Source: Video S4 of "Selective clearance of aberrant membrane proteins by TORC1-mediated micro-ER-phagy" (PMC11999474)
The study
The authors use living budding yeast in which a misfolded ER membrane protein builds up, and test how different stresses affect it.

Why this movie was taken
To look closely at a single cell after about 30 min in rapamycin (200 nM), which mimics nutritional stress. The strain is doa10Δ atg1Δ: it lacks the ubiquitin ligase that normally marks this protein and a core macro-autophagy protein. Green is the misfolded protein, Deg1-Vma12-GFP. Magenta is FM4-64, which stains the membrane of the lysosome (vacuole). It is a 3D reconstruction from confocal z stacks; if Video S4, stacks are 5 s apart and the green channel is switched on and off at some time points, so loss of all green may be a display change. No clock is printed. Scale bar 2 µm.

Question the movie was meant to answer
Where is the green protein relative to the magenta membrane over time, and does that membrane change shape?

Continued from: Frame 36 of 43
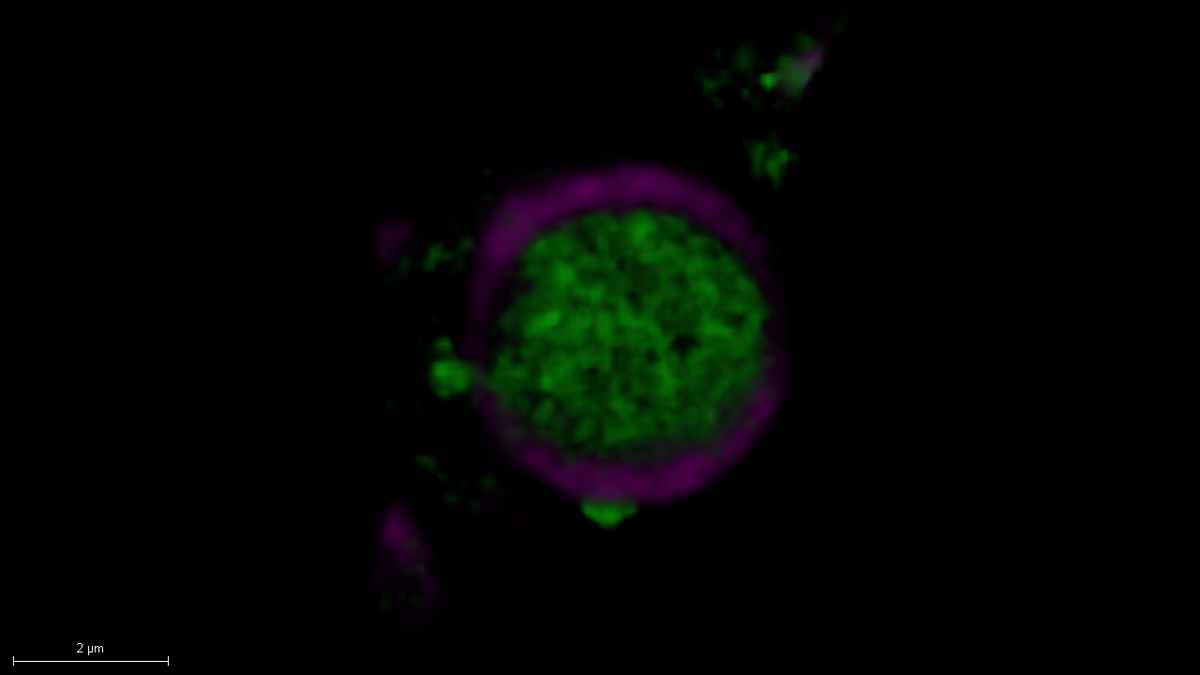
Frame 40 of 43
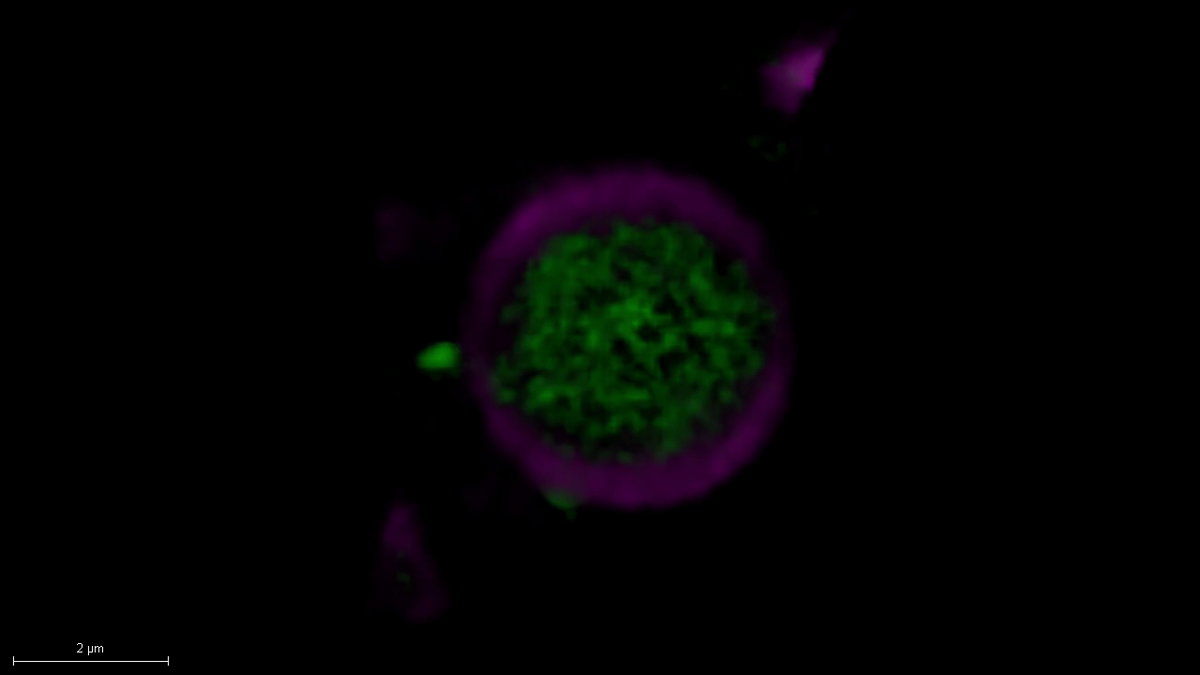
The ER at the nucleus–vacuole contact draws back without visible uptake, so the attempted-entry idea weakens. The neck linking the Deg1-Vma12-GFP patch to the lumen disappears first. The patch then shrinks to an oval about half a micrometre long, with a narrow dark gap between it and the vacuole. FM4-64 there is faint but smoothly curved, with no fold or pocket left behind. My last note leaned too far toward uptake: recurrent links also fit ER repeatedly touching the vacuole. The patch's shrinkage could mean that a piece entered unseen, but no fragment appears inside the membrane.

The blunt shoulder rounds off with no ER patch beside it, so that deformation was temporary. The opposite patch flattens, then reappears dimmer about 0.6 µm closer to the nucleus, overlapping the rim. This is probably mobile ER again, although early docking is possible.

The lumen signal becomes sparser as most outer ER fades, giving no evidence of new delivery. Its persistence still fits GFP delivered earlier.

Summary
Without Doa10, misfolded Deg1-Vma12-GFP builds up in the ER; without Atg1, ordinary macroautophagy cannot clear it. Rapamycin, by inhibiting TORC1, promotes microautophagy in other yeast work [PMC7542719], and the movie asks whether the vacuole takes up ER directly. The 43 frames hold only 20 different stacks, most shown for two frames. Times assume 5 s per stack, about 1.6 min in all; the interval for this cell is not printed.

At the start, the protein fills the nuclear envelope and scattered, probably cortical, ER. The vacuole presses against the nucleus and holds only sparse lumen signal. By about 25 s (frame 12), ER patches overlap the vacuole's rim at two other sites, then move. By about 50 s (frame 22), the nuclear ring is thin and broken, a compact patch has formed at the nucleus–vacuole contact, and the lumen signal is almost continuous. At about 70 s (frame 30), the patch sends a fine thread toward the lumen. By about 95 s (frame 40), the link is gone and a small patch remains outside. Most visible GFP signal is then in the lumen, while the vacuole membrane stays nearly round. Redistribution is possible, but entry was not seen.

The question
Partly answered. Deg1-Vma12-GFP begins mostly outside the FM4-64 membrane, beside and partly overlapping it (frames 1 and 12), and ends mostly inside its outline (from frame 24), though outer patches persist. The membrane changes only slightly, and outward: a bulge of 0.1–0.2 µm stays near the mobile ER patch at the vacuole's shoulder from frame 12 to frame 38 and is gone by frame 40. No inward fold stands out from the outline's irregularity, and I saw no closed pocket or internal membrane-bound piece. The frame 30 thread and the recurring neck (frames 26–36) are the best hints of uptake, but they withdraw by frame 40. The authors' rotating view of this cell shows the compact patch against the vacuole's outer face. The movie is compatible with microautophagy without showing it. Bleaching and display scaling prevent a firm reading of the shift; movement out of view is less likely, because the ring reappears faintly in its old place (frames 26 and 32).

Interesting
1. Lumen signal rises while nuclear-envelope signal falls. From stack to stack both flicker together, which points to display or detection, but the trend runs the opposite way: the lumen goes from far dimmer than the envelope to far brighter. Equal bleaching or simple rescaling would not reverse their order; faster bleaching of the envelope over a stable vacuolar background could. A less acidic lumen could also brighten previously delivered GFP without new entry. Confidence in delivery is low to moderate. Test with raw intensities, an unlabelled strain, a pH-insensitive tag, a vacuolar pH sensor, GFP-cleavage blots, and ESCRT or *pep4Δ* mutants.

2. One compact ER patch beside the nucleus outlasts the ring. It may concentrate misfolded protein before uptake or quarantine it. Known piecemeal microautophagy at the nucleus–vacuole junction needs the core autophagy machinery [PMC7352367], whereas uptake of ER whorls does not need Atg1 [PMC4163648], so entry here would resemble the second more than the first. I am moderately sure the patch persists, but not of its function. Test by co-imaging a general ER marker and Nvj1, in *nvj1Δ* cells, with bleaching recovery.

3. FM4-64 is weak beside the nucleus but also on the opposite side. Polarised excitation of oriented dye could explain both, so exclusion of membrane components at the junction is not needed. Confidence is moderate. Test by rotating the polarisation and comparing with Vph1-mCherry; a dim zone that stays beside the nucleus would support a membrane domain.

